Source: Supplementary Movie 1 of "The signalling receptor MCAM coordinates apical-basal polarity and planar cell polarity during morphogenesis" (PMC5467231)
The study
The authors ask how the membrane protein MCAM (also called CD146) works in cell polarity and in the shaping of tissues, using cultured human cells, zebrafish and Xenopus embryos.

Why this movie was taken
It is part of a set of live recordings following MCAM or, for comparison, the FGF receptor FGFR1 in human embryonic kidney HEK293 cells exposed to a gradient of the growth factor FGF4. The cells sit in a chamber slide with FGF4 (10 ng/ml source solution) added to one side. Here the green signal is the cell's own (endogenous) MCAM; the text does not say how it was made fluorescent in live cells. Single panel, spinning disk confocal, 60x lens, one frame about every minute for about 30 min; clock in red at top right. Scale bar 10 µm. The direction of the gradient is not marked in the frames, and it is not stated how long after FGF4 addition the clock starts.

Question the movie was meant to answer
Does the distribution of endogenous MCAM in the cell change over time in an FGF4 gradient, and if so, where and when?

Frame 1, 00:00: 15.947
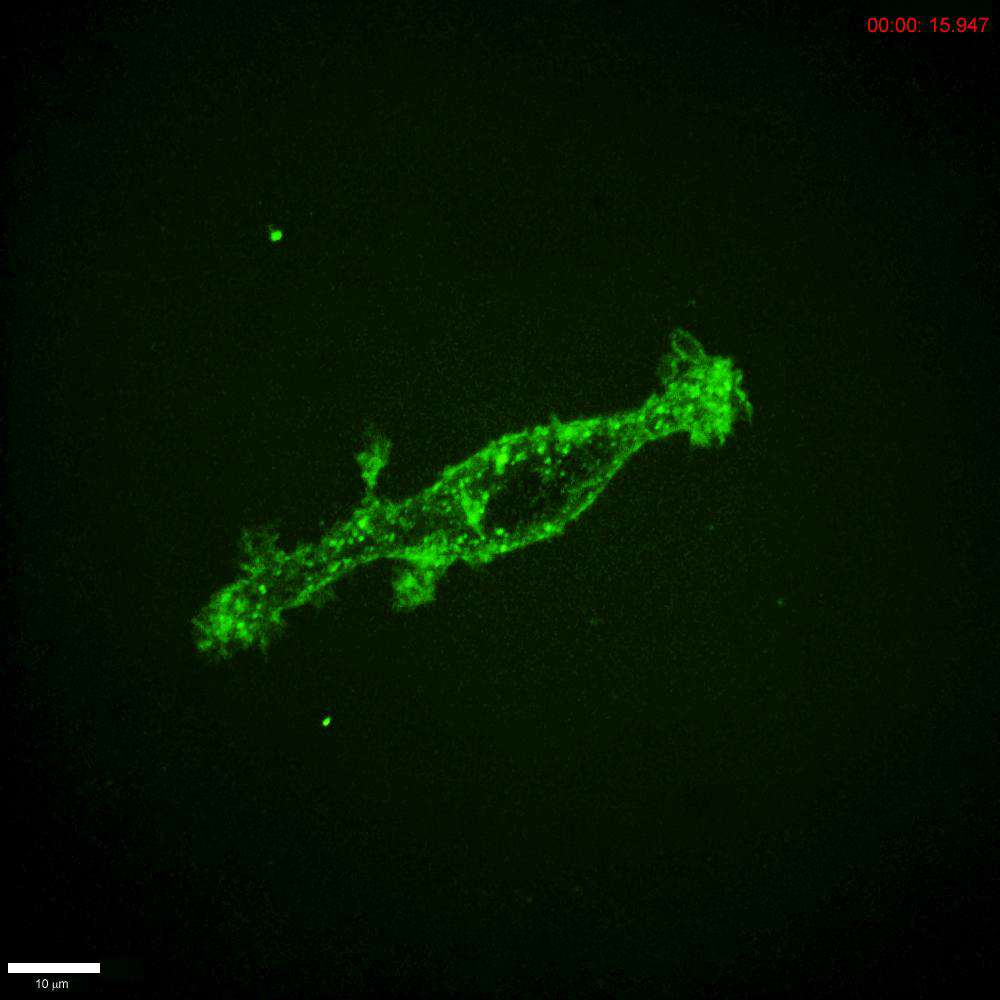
MCAM is a single-pass immunoglobulin-family receptor that works at the plasma membrane. In other work its tail carries an ERM-binding site that can link it to actin (PMC7421905) and an endocytosis motif, and in migrating melanoma cells Wnt signalling moves it by endocytosis to the cell rear, with actin and myosin (PMC5703611). Like most surface receptors, it is made in the ER, passes through the Golgi, and then cycles between surface and endosomes, so a cell could redistribute it by directed trafficking, local retention or lateral movement. FGF4 normally signals through FGF receptors, but a later review reports that it also binds MCAM directly (PMC7421905). The experiment asks whether an external gradient of it biases where MCAM sits.

At the start, this HEK293 cell is already elongated, about 67 µm from tip to tip, with MCAM at both ends. MCAM outlines the cell margin and fills the ruffled, probably actin-rich protrusions at both ends and on both flanks. The end nearer the nucleus is already about 1.3 to 1.5 times denser than the opposite one, though folded, overlapping membrane could explain that. Many MCAM puncta in the cytoplasm are probably transport vesicles or endosomes, and a wedge of signal against the nucleus, which is the dark oval, may be Golgi or recycling compartment. FGF4 may already have reached the cell, so this is a reference state, not necessarily an unstimulated one.

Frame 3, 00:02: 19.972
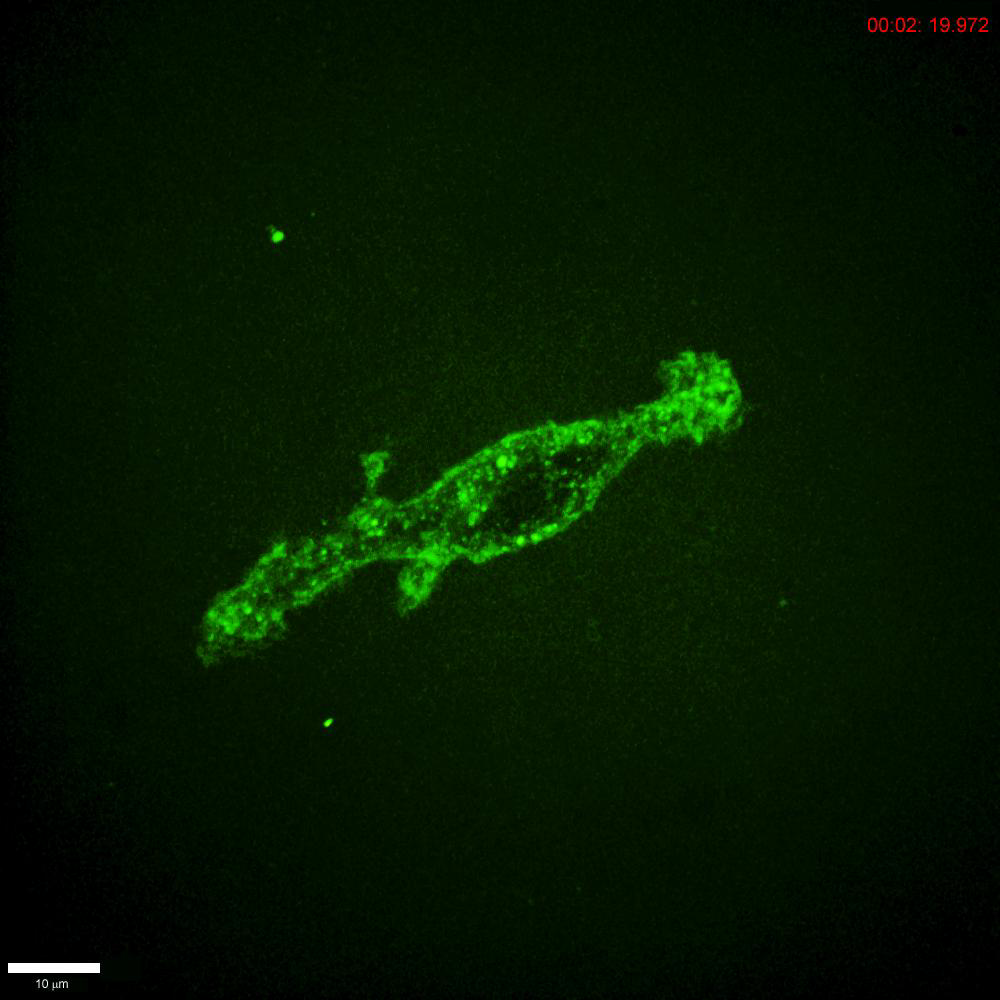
The cell is remodelling its edge quickly, but it has not yet moved MCAM toward either end. In about two minutes the thin loop of membrane at the end nearer the nucleus folds back into the ruffle. The fan on the flank near the opposite end draws in, and the stalked protrusion on the same flank shrinks. Each keeps its MCAM while it reshapes, so the receptor is probably carried along with membrane whose actin support is turning over. Ruffles in other cells turn over on this timescale without a gradient, so this alone is not evidence of an FGF4 response.

Inside, the MCAM wedge beside the nucleus loosens into separate puncta, and a few bright puncta now line the nucleus's opposite side, near the cell margin. Vesicles leaving a Golgi or recycling compartment could explain this, but so could a slight focus change, and single puncta cannot be followed at one frame per minute. Both ends remain rich in MCAM.

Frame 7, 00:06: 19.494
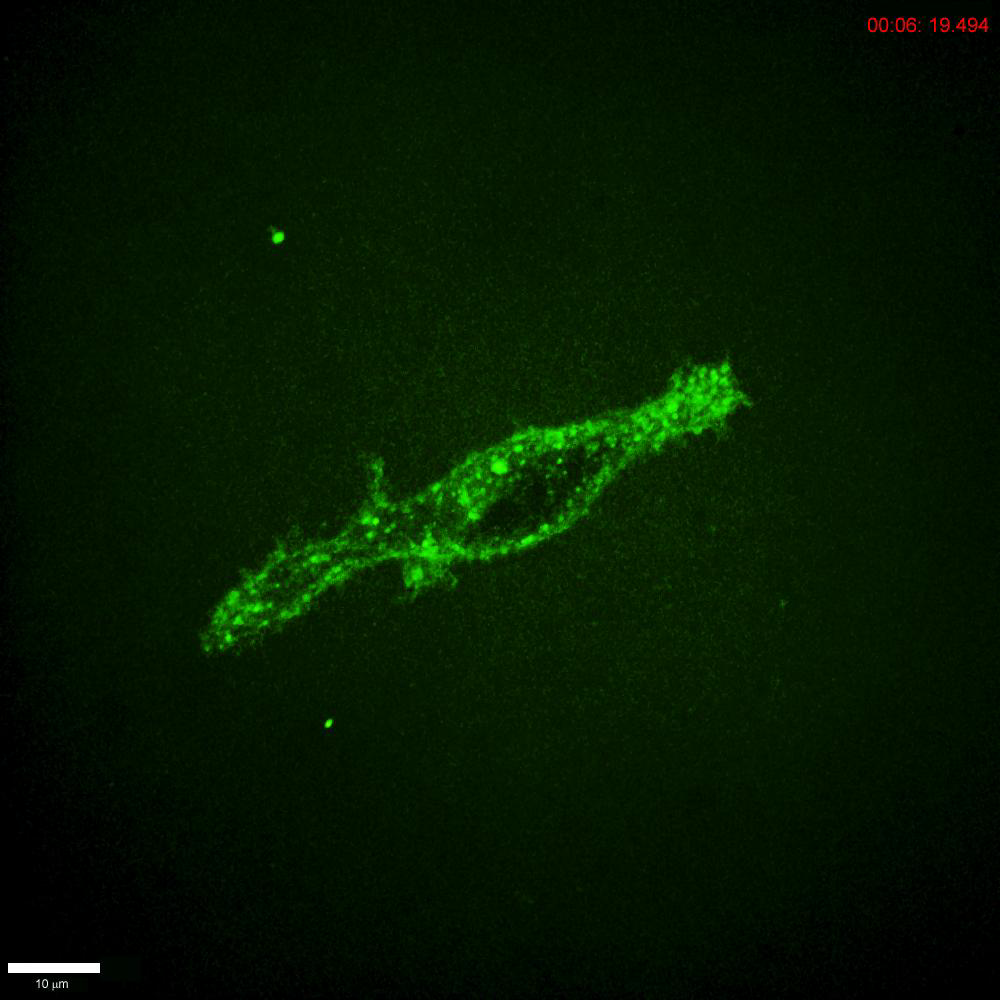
The cell is pulling in its ruffles while its two ends stay in place, so it becomes more slender without migrating. The broad ruffle at the end nearer the nucleus narrows step by step into a compact tip with short spikes, and the neck behind it looks thicker and richer in MCAM. The opposite end loses its faint fringe and becomes a slimmer tongue. On the flanks, the stalked protrusion collapses to a thin spike and the other shortens and broadens, with MCAM concentrated at its base. Weaker actin-driven protrusion or stronger cortical contraction could explain this, but neither is labelled.

MCAM is still at both ends. It looks denser near the nucleus-proximal tip, but membrane packed into a smaller area would look the same without new delivery. One large punctum beside the nucleus persists throughout, probably an endosome or vesicle cluster. The MCAM wedge there becomes compact again, so its earlier loosening was probably fluctuation rather than sustained export.

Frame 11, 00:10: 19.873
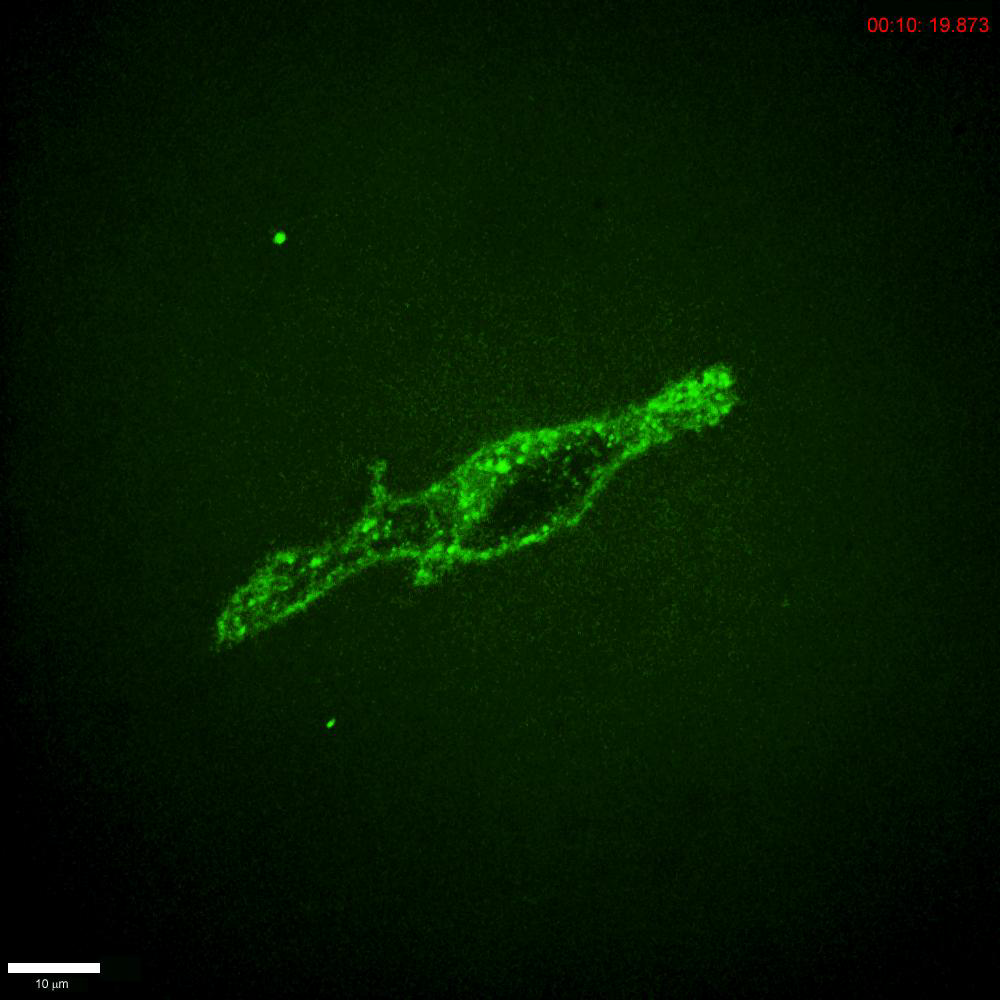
The cell keeps shrinking its protrusive edge, and it now shortens mainly from one side: the tongue opposite the nucleus draws in by about 1.5 µm, while the body of the nucleus-proximal tip moves by less than 0.5 µm. That tip loses most of its short spikes and becomes a compact, MCAM-dense lobe. The larger flank protrusion withdraws step by step to a small knob, while the thin spike opposite barely changes. Retraction of protrusions on several sides fits a general loss of protrusion or rise in contractility, with the tongue probably the less firmly anchored end, but actin, myosin and adhesions are not visible.

MCAM stays modestly uneven between the ends, about 1.5 to 1.6 times denser at the nucleus-proximal tip, as it was in the earlier minutes. The tongue and the cytoplasm behind it look sparser, leaving a clearer margin outline there. Beside the nucleus, the MCAM wedge keeps its brightness while most of the cell dims, and signal begins to fill the gaps between its puncta, so this pool holds a growing share of the visible MCAM. Vesicles gathering at a Golgi or recycling compartment could do this, but so could a slow focus change.

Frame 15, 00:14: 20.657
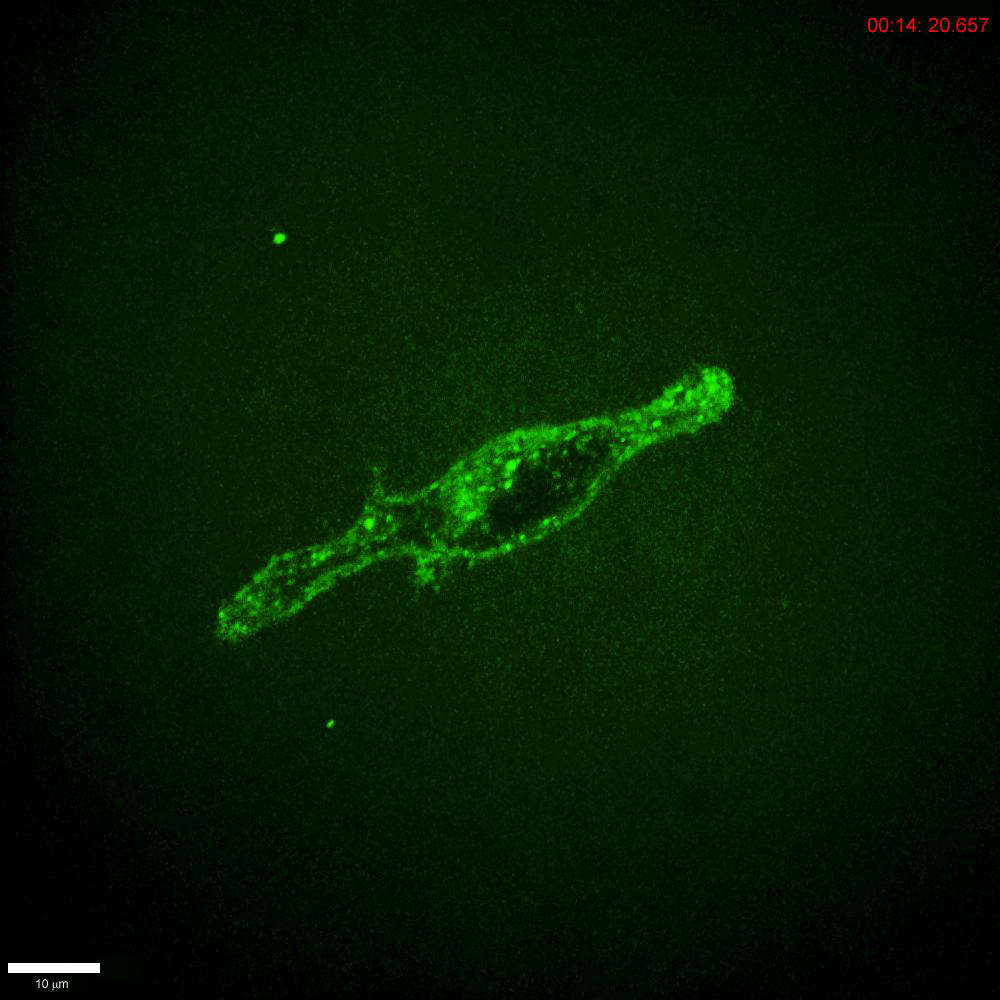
The cell shortens more slowly, by about 1 µm in four minutes, and is now smoothing its outline, with MCAM still modestly denser at the nucleus-proximal end. That tip changes from an uneven lobe into a rounded cap, and the MCAM in the neck behind it looks somewhat sparser. The cap could reflect retention or delivery of MCAM at the tip, but a rounded, thicker tip also stacks more membrane in the optical section. The opposite tongue slims further yet keeps MCAM along its margin and at its end, so the receptor has not become confined to one pole. The thin flank spike weakens while the knob opposite persists with fine extensions, consistent with continued low protrusive activity.

Inside, the MCAM wedge beside the nucleus becomes denser relative to the rest of the cell and more continuous, probably through vesicles clustering at a Golgi or recycling compartment. Endocytic return from the shrinking edge could feed it, but a slight focus change could look similar, and no transport route is resolved.

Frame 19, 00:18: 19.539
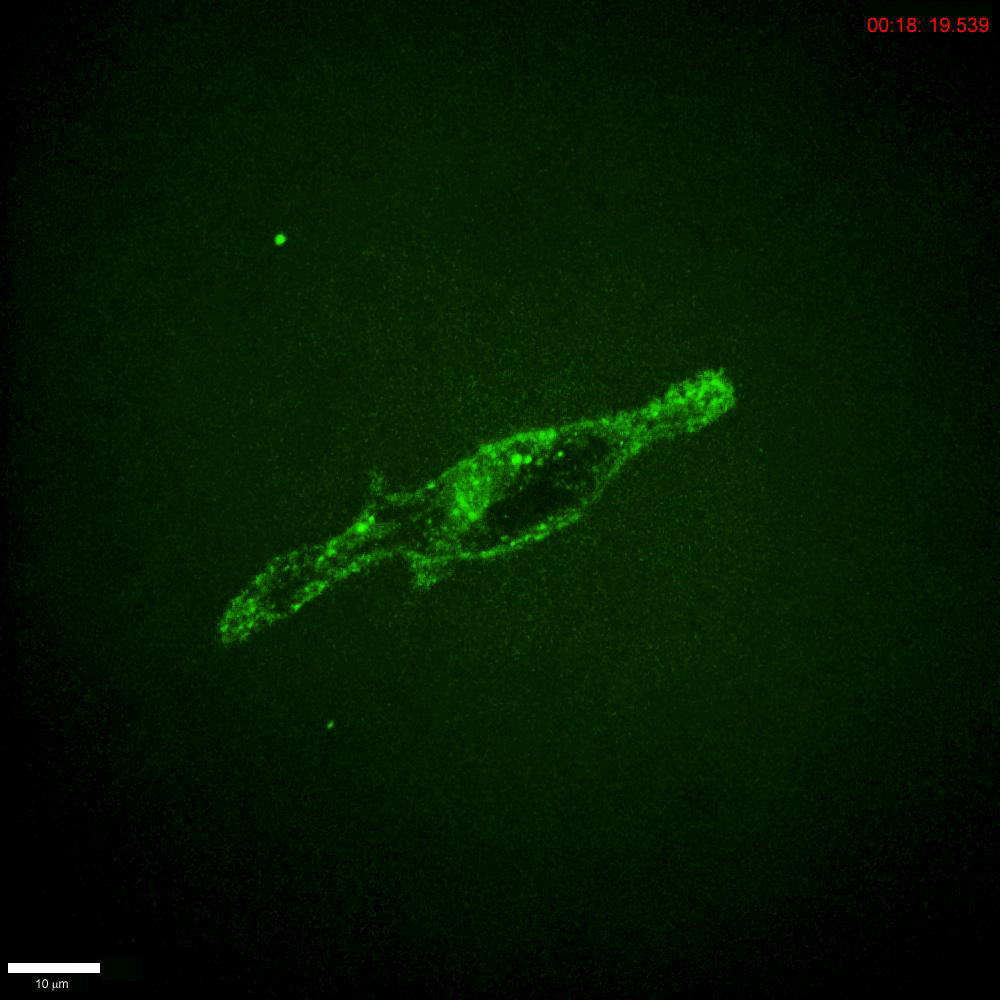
The cell has settled into a nearly fixed shape, and its modest MCAM asymmetry is not clearly growing. Both ends hold position to within about 1 µm, and the flank knob and thin spike persist, so the earlier retraction has largely stopped. Remaining protrusions and adhesions probably now balance cortical tension. The rounded nucleus-proximal cap becomes more patchy, but it and the opposite tongue tip dim by similar fractions, so the cap stays about 1.7 times denser. This weakens the idea of progressive accumulation at the cap. Much of the dimming comes in the last minute, and a stationary speck beside the cell fades too, so focus has probably shifted as well as any bleaching.

Trafficking probably continues inside. The MCAM wedge beside the nucleus has broadened into a smoother zone with fewer distinct puncta, and it loses less signal than the rest of the cell, so its share of the visible MCAM rises to roughly one fifth. Vesicles packing at a Golgi or recycling compartment could explain this, and it gives no sign of a bulk shift to the surface. The large punctum changes shape between frames and now appears as a close pair, consistent with a clustered or dividing endosome, but also with separate vesicles moving through focus.

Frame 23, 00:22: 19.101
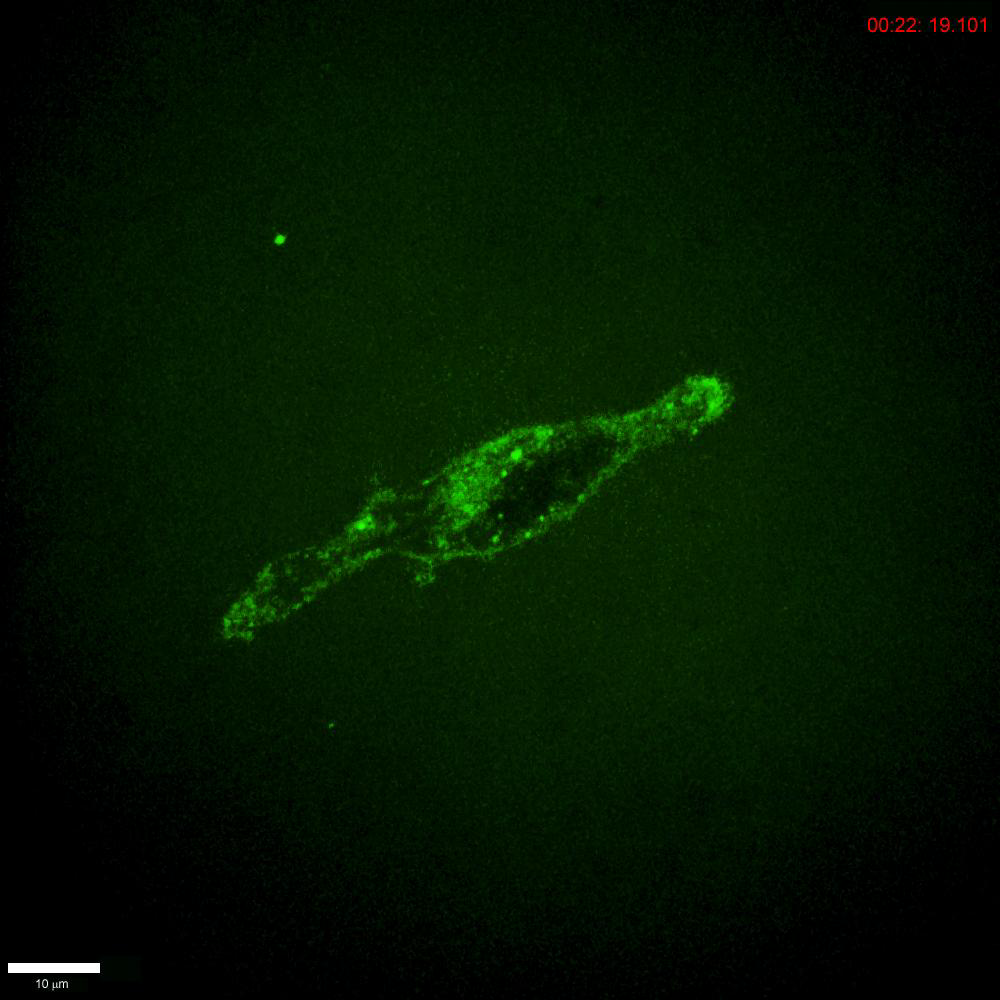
The cell keeps its length and position, and MCAM thins across most of it while the zone beside the nucleus largely holds, so the distribution becomes more perinuclear without becoming more one-ended. The outermost edge of the nucleus-proximal cap keeps a dense crescent as the neck behind it grows sparser. The opposite tongue behaves similarly: its shaft thins more than its tip. Both ends dim by nearly the same fraction, so the cap stays about 1.7 times denser than the tongue tip and the case for growing asymmetry gains nothing. The cap also narrows into a rounder knob, so membrane packing could account for its crescent. Some of the dimming is probably focus or bleaching, because a stationary speck beside the cell also fades.

The flank knob shrinks to a small, thin-necked loop, showing that slow local retraction continues. Inside, the paired puncta first merge into one spot, then the large punctum has a smaller companion on its other side that stays separate. This favours independent vesicles meeting and parting over a completed division, though identities cannot be followed at this frame rate. A few puncta become distinct along the nucleus's opposite side, possibly endosomes.

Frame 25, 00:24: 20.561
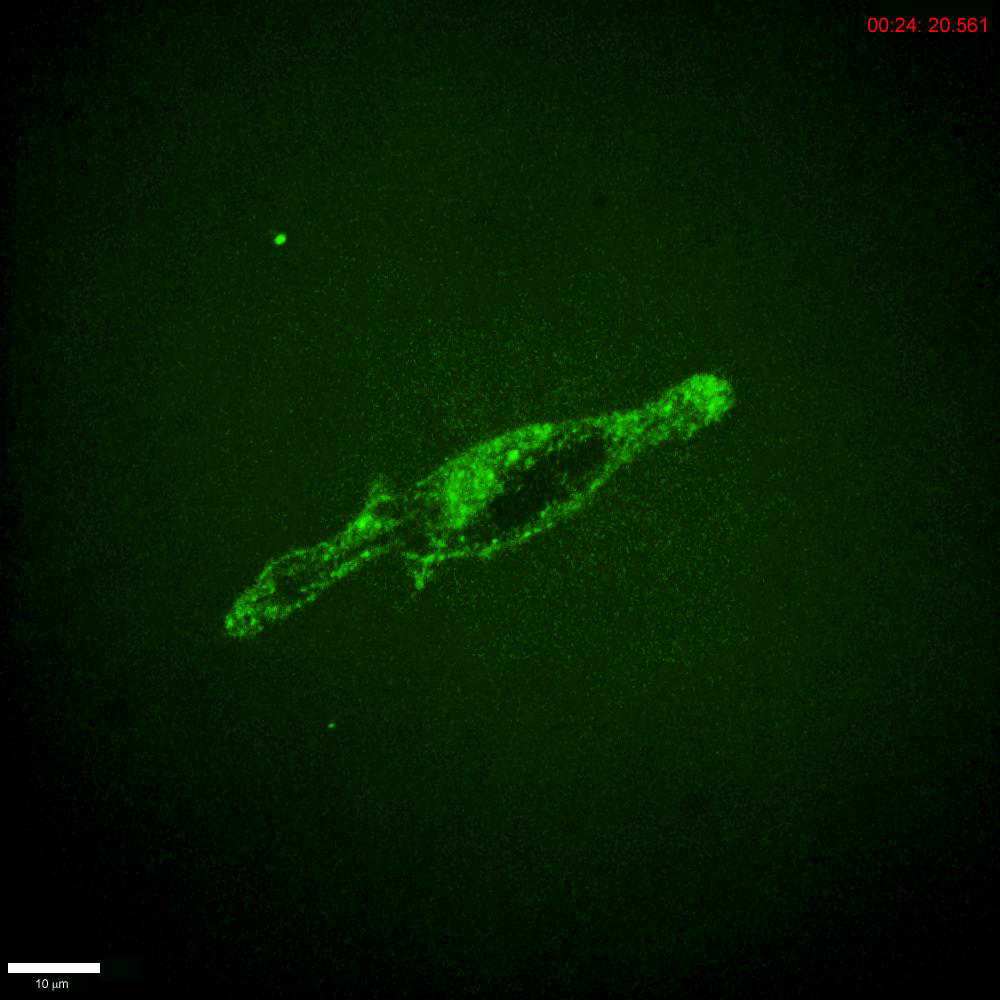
The cell holds its shape, and MCAM stays enriched at the nucleus-proximal cap without becoming exclusive to it. The crescent at the cap's edge broadens until most of the cap is dense, but the neck behind it fills in as well, and the opposite tongue keeps a clear margin and an MCAM-rich tip. The tongue gains at least as much as the cap, so this is not delivery to one pole. Signal rises across the whole cell together with the background haze, and within two minutes, so a change in focus or detection probably explains much of this gain. It also shows that part of the dimming before it was reversible, and so was not all bleaching or loss of receptor.

The flank loop collapses over two minutes into a short, branched spike, a local change that brightness cannot explain and that probably reflects continuing actin turnover. The broad MCAM zone and the large punctum persist beside the nucleus, while the puncta along its opposite side become less distinct against the margin. They may have moved or left focus; delivery to the surface is not resolved.

